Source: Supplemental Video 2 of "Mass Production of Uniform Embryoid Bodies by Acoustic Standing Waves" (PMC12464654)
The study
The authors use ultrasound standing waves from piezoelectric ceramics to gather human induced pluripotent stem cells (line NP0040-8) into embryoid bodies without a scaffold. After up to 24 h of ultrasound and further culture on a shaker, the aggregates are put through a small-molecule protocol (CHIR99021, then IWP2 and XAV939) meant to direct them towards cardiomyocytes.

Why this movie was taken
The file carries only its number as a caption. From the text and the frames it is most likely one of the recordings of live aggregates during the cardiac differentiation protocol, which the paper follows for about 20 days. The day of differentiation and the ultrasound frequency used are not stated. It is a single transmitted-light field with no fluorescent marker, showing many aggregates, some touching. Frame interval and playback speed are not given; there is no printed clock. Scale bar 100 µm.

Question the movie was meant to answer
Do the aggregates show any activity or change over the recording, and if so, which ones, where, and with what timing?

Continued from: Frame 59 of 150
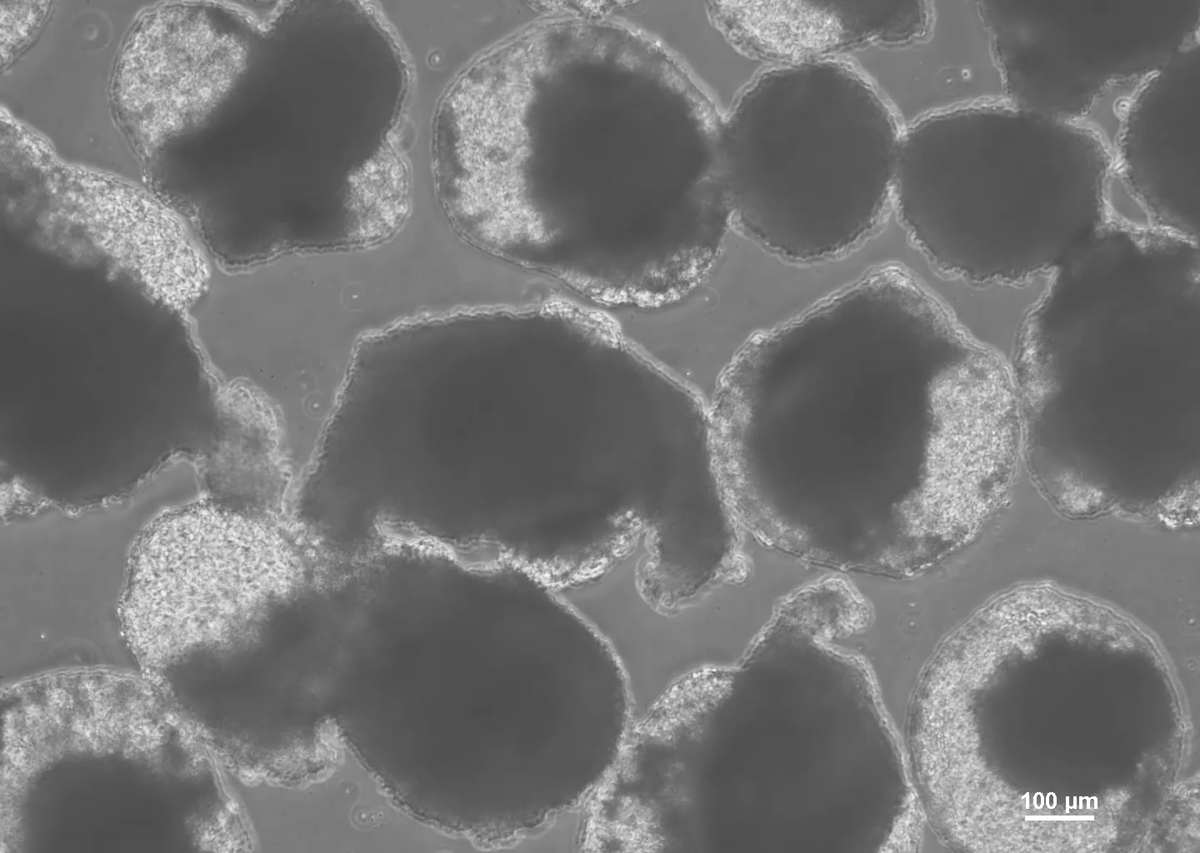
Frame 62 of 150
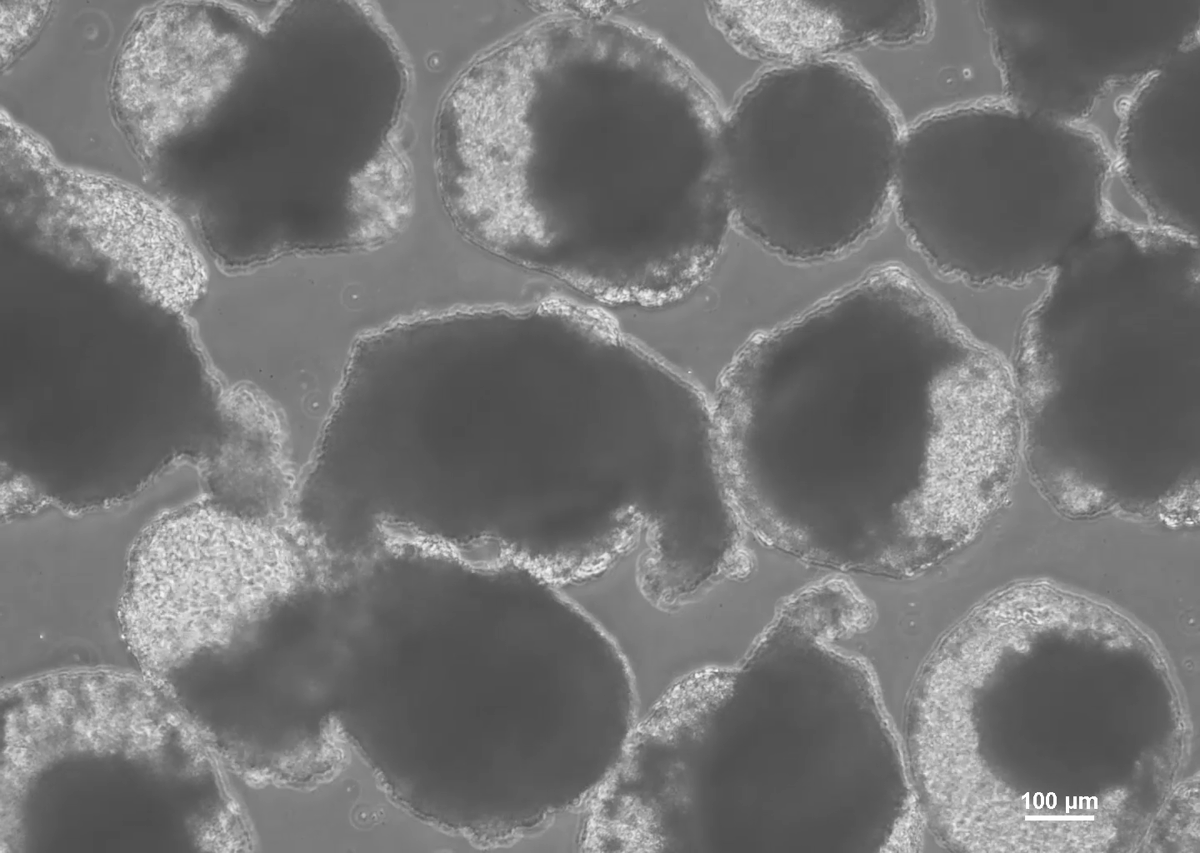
The aggregate below the central one contracts again, for a fourth time at 16-frame spacing. At frames 61 to 62 its dense neck is jerked about 8 µm toward the hook-tipped aggregate, its granular cap is dragged after it by about 4 µm, and its lowest margin slides slightly the other way. The same brief displacement and rapid return have followed each earlier onset, so the far position is the contracted one, probably produced by cardiomyocytes in the dense body. The central flank is meanwhile finishing its recoil, so a central twitch is not the driver.

The aggregate with a dense core inside a broad translucent shell, below the large capped neighbour, moves for the first time. At frame 62 its shell shifts abruptly by about 4 µm toward the hook-tipped aggregate. It had stayed quiet for 60 frames, so it may have a slow or intermittent pacemaker. The two-capped aggregate starts to push out its smaller cap in the same frame. The capped aggregate above slides back, relaxing, and the aggregate across the bridge has nearly finished its return. The compact spheres show no clear shortening.

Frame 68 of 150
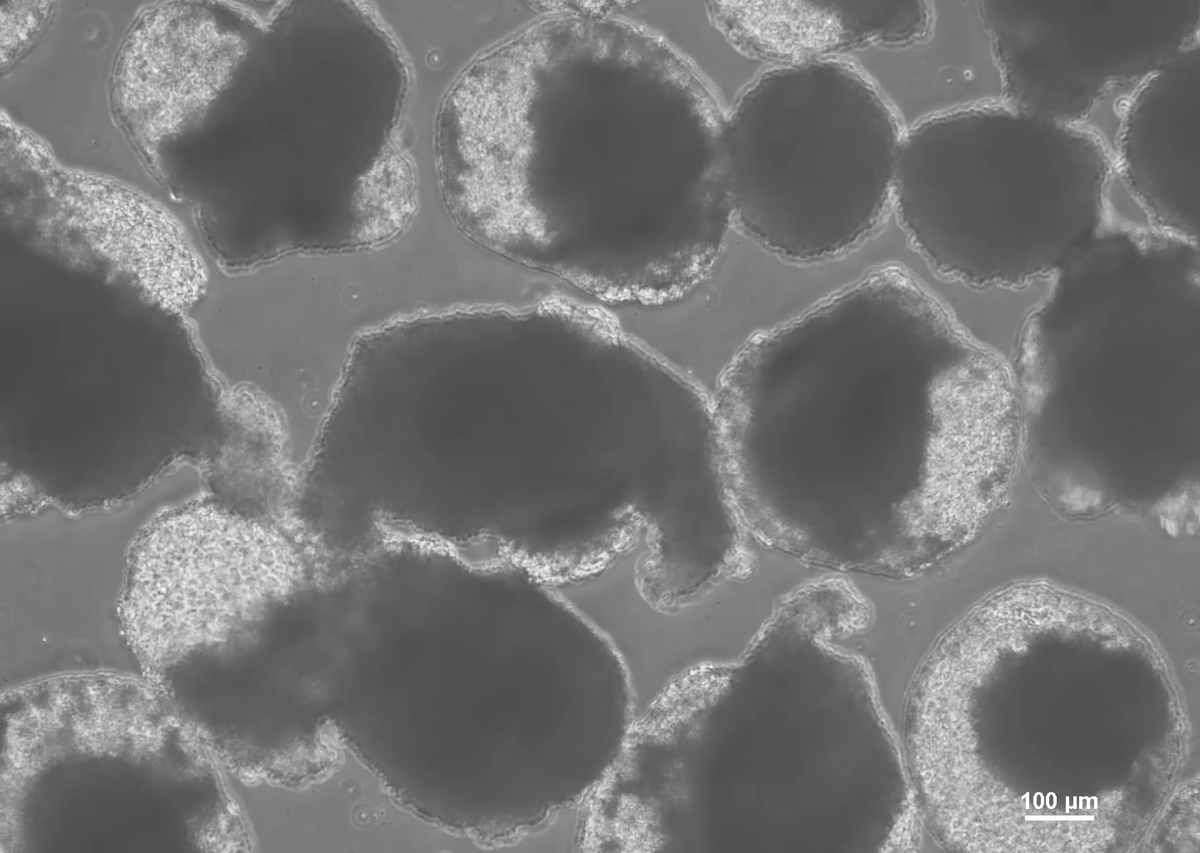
The two-capped aggregate completes its contraction and holds it, and the aggregate beyond the large capped neighbour begins its own only at the end of this interval. By about frame 63 the first has notched one corner, straightened its lower margin and pushed its smaller cap outward by about 8 µm, 36 frames after its first onset. The second starts to draw its dense top away from the strands at frame 68, about 39 frames after its first. The lag between them has grown from about two frames to five or six, so their first near-coincidence was probably chance overlap of independent pacemakers with similar periods.

The hook-tipped aggregate contracts at about frame 63 or 64, keeping its 17-frame interval and falling further behind the aggregate below, whose neck has sprung back by 65 or 66. The shelled aggregate reaches a displacement of about 7 µm by frame 65 and holds it, a plateau that resembles the slower beaters rather than the brief twitch of the aggregate below. The central aggregate and the one across the bridge rest, as their cycles predict.

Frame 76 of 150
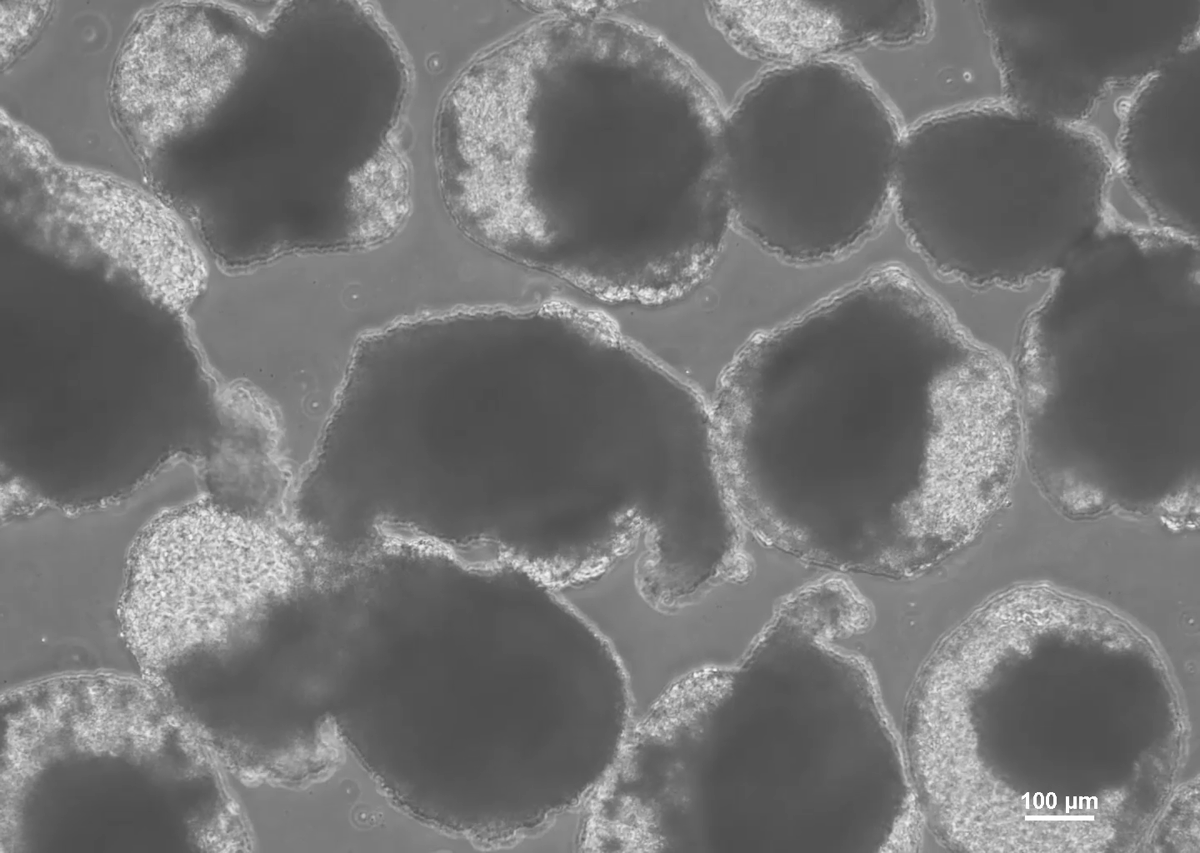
The central aggregate contracts for a fifth time at frames 70 to 71, on schedule, supporting one regularly firing cardiomyocyte region. Its flank is drawn in about as far as before, and then bulges back slowly through frame 76, as it did after its earlier contractions. The quick inward pull and slow recoil repeat from beat to beat, as expected if active shortening is brief and the stretched tissue returns viscoelastically.

The two-capped aggregate relaxes, drawing its smaller cap back between about frames 70 and 74. The aggregate beyond the large capped neighbour completes its contraction at frame 69, holds for about four frames, and returns its dense tissue toward the strands mainly at frames 74 to 76. Both therefore repeat their earlier cycle of shortening, plateau and recoil. The shelled aggregate also begins to ease back from about frame 74, after a hold of roughly ten frames, which makes its displacement a reversible contraction.

At frames 75 to 76 the aggregate across the bridge contracts for a fourth time, about 22 frames after its third. Its onsets near 8, 31, 53 and 75 are evenly spaced, so its pacemaker is regular, though slower than the central one.

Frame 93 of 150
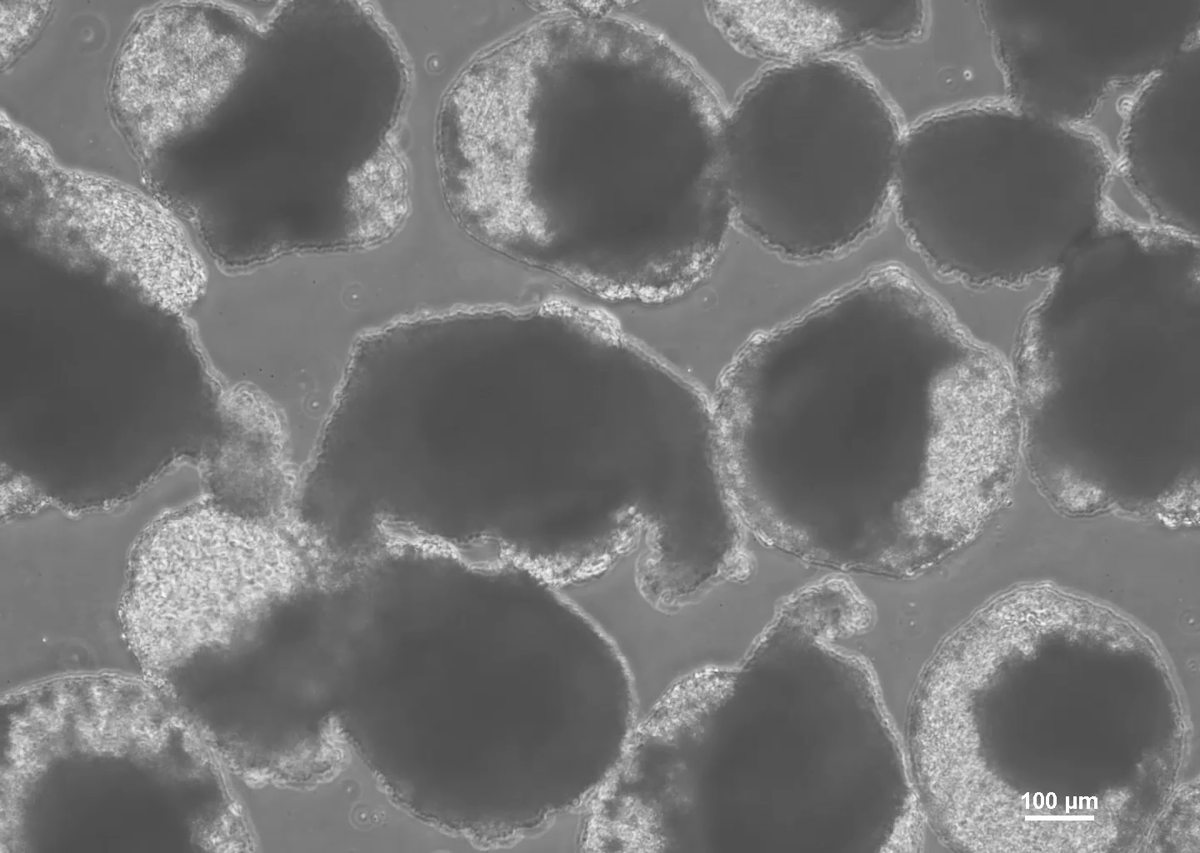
The large capped neighbour contracts for a second time. From about frame 78 its cap moves about 6 µm toward the far-side aggregate while its lower margin is drawn up and its central-side rim down, the same deformation as near frame 11. It holds for roughly ten frames and relaxes between about 85 and 91. It is therefore active, with a cycle of about 67 frames, much slower than the central body it touches.

The central aggregate contracts at frames 85 to 86 as strongly as before. The aggregate below twitches at about 77 and again at 92 to 93, and its hook-tipped neighbour at about 81; the lag between those two is now four frames, so touching has not synchronised them. The aggregate across the bridge relaxes over frames 81 to 85. The corner aggregate contracts at 82, and the partly visible one touching the compact sphere at 85, 43 frames after its previous event.

The capped aggregate above fails to contract near frame 78, when its earlier spacing of about 28 frames would have brought another beat, and stays still through frame 93. Its pacemaker may have paused or its excitation failed to spread. The two-capped and far-side aggregates rest, as their cycles predict.

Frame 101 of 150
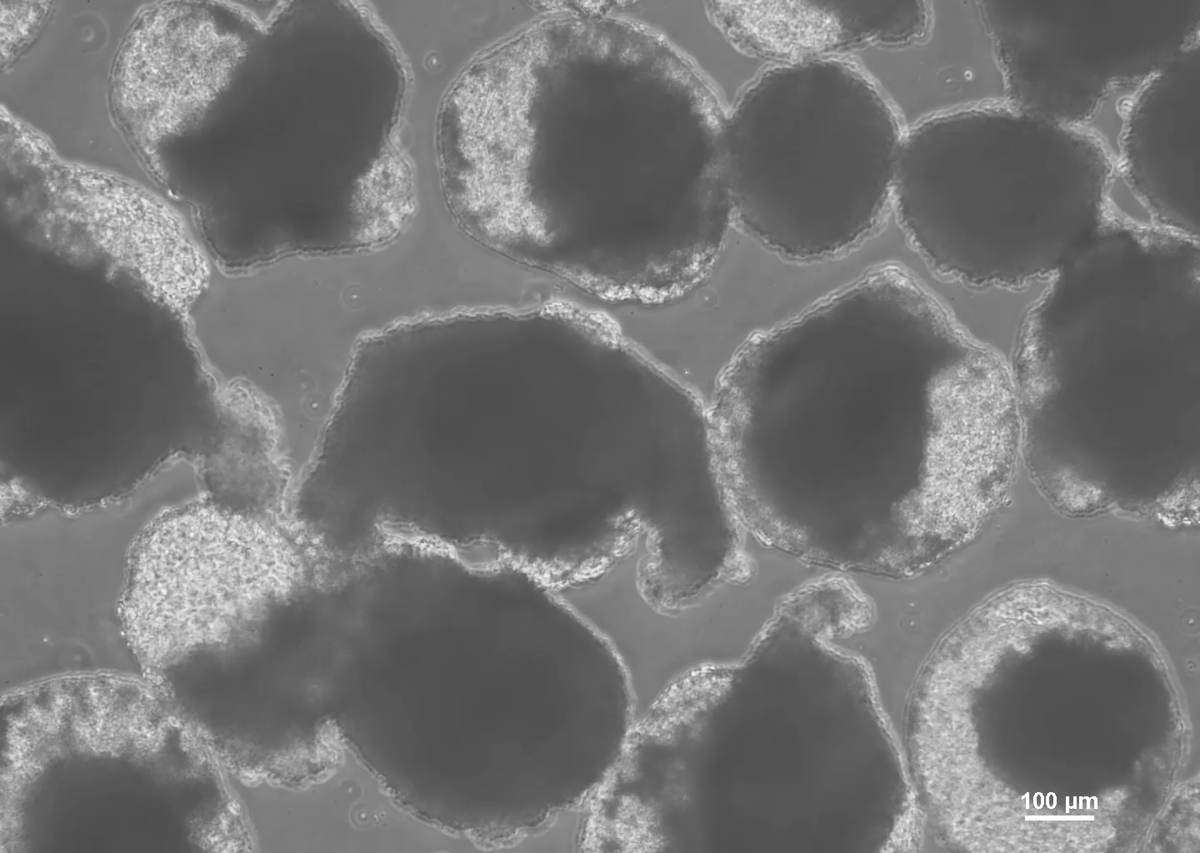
Five aggregates contract within about three frames, apparently because their separate cycles happen to coincide. The aggregate across the bridge draws its margin and lobe about 10 µm away at frames 98 to 99, and the hook-tipped one pulls its far side down in the same frames. The two-capped aggregate pushes out its smaller cap at 99, the central flank is drawn in at 100 to 101, and the shelled aggregate shifts its shell at 101. Each comes close to when its own earlier spacing predicts: 23 frames after the last for the bridge-side body, about 18 for the hook-tipped one, 36 for the two-capped one, 15 for the central one and 39 for the shelled one. Earlier onsets of these bodies did not cluster in this way, so a common trigger is unlikely.

The bridge-side and central onsets need more care. The first, third and fifth bridge-side contractions have come one to two frames before every third central one, close to a 2:3 ratio. Weak coupling through the bridge could favour that, but so could chance. Before the central flank moves, its lower corner is drawn about 3 µm toward the bridge, a passive pull. The aggregate beyond the large capped neighbour is still at rest, now lagging the two-capped one more than before.

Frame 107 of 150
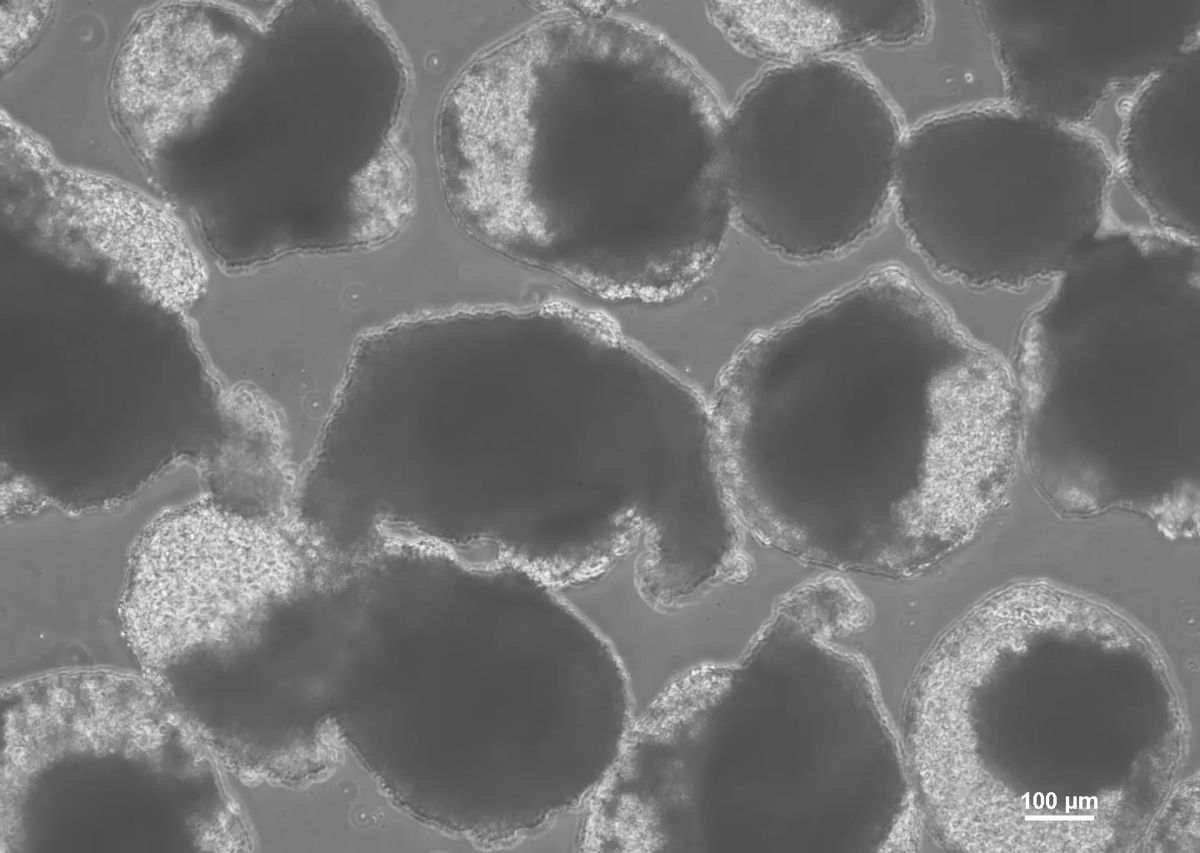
The aggregate beyond the large capped neighbour contracts while bodies that shortened earlier let go. At frame 107 it draws its dense top down from the compact sphere and strands, exposing translucent tissue there, and dense tissue near its lower margin moves by more than 15 µm, as in its events at 29 and 68. It now follows the two-capped aggregate by eight frames, after lags of about two and then five or six. That drift is expected of independent cardiomyocyte pacemakers with similar but unequal periods, and argues against shared excitation.

The aggregate across the bridge relaxes, its bridge-side margin moving back toward the central body by frame 107 and its granular cap settling. The central aggregate recoils from its contraction at 100 to 101, its flank bulging outward again. The two-capped aggregate starts to draw its smaller cap in from about frame 106. The shelled aggregate holds its contracted position. The other shelled aggregate, at the field edge, lifts its rim by about 5 µm at 105 to 106; with earlier events near 6 and 55, this gives it a slow but regular cycle of about 50 frames.

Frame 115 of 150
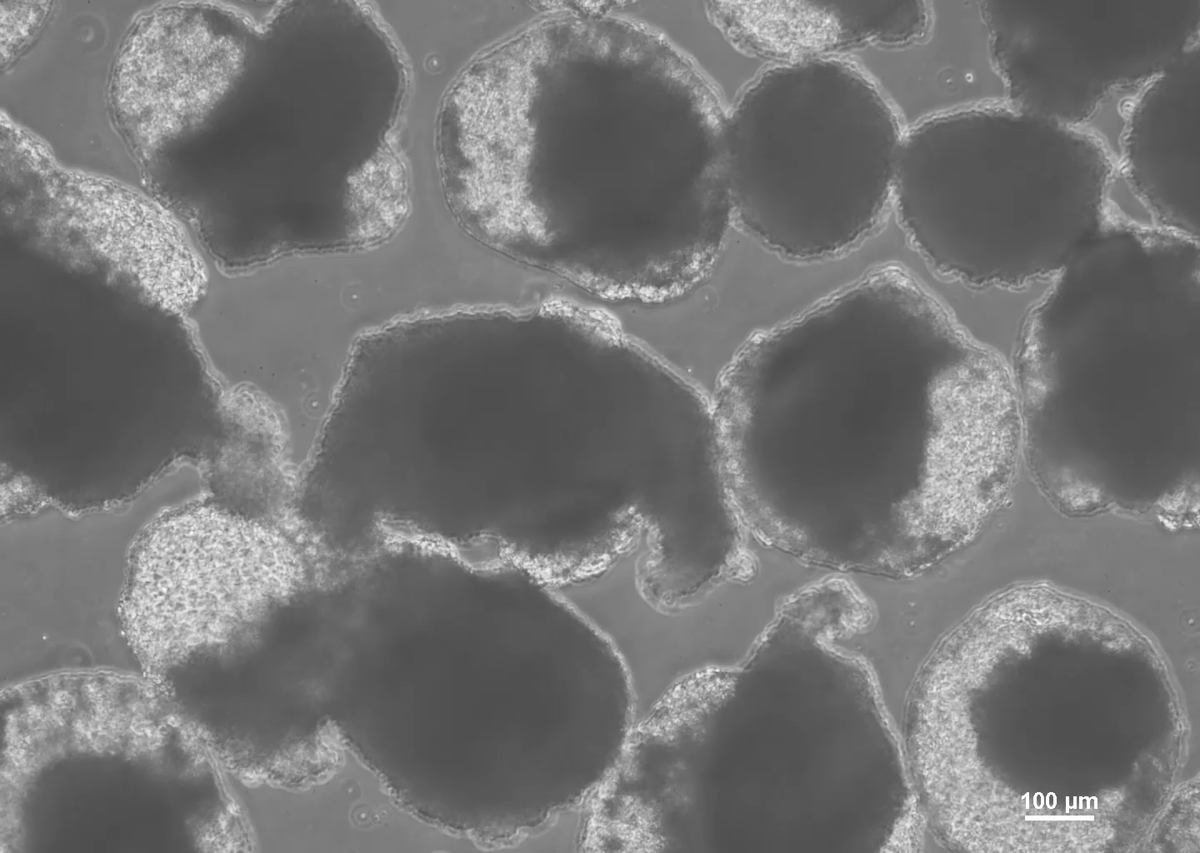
The aggregate below the central one twitches again at frames 108 to 109, keeping its 16-frame spacing. Its neck moves about 8 µm toward the hook-tipped aggregate and is back by about frame 112, while the side touching that neighbour recoils more slowly. Seven evenly spaced events make a regular pacemaker the best explanation. The central aggregate finishes relaxing by about frame 110 and then rests; counted from its last onset near 100, its next beat is due just after this interval.

The two-capped aggregate relaxes, drawing its smaller cap inward by about 8 µm by frame 110, which completes a third cycle. The aggregate beyond the large capped neighbour brings most of its dense tissue back toward the strands between about 112 and 115, six frames after contracting. The shelled aggregate at the field edge lowers its rim, and the one below the large capped neighbour begins to ease back at about 115, again after a long hold.

The corner aggregate contracts once more at about 112 to 113, giving a fourth event at spacing of about 31 frames. The aggregate across the bridge stays at rest, and the capped aggregate above remains quiet.

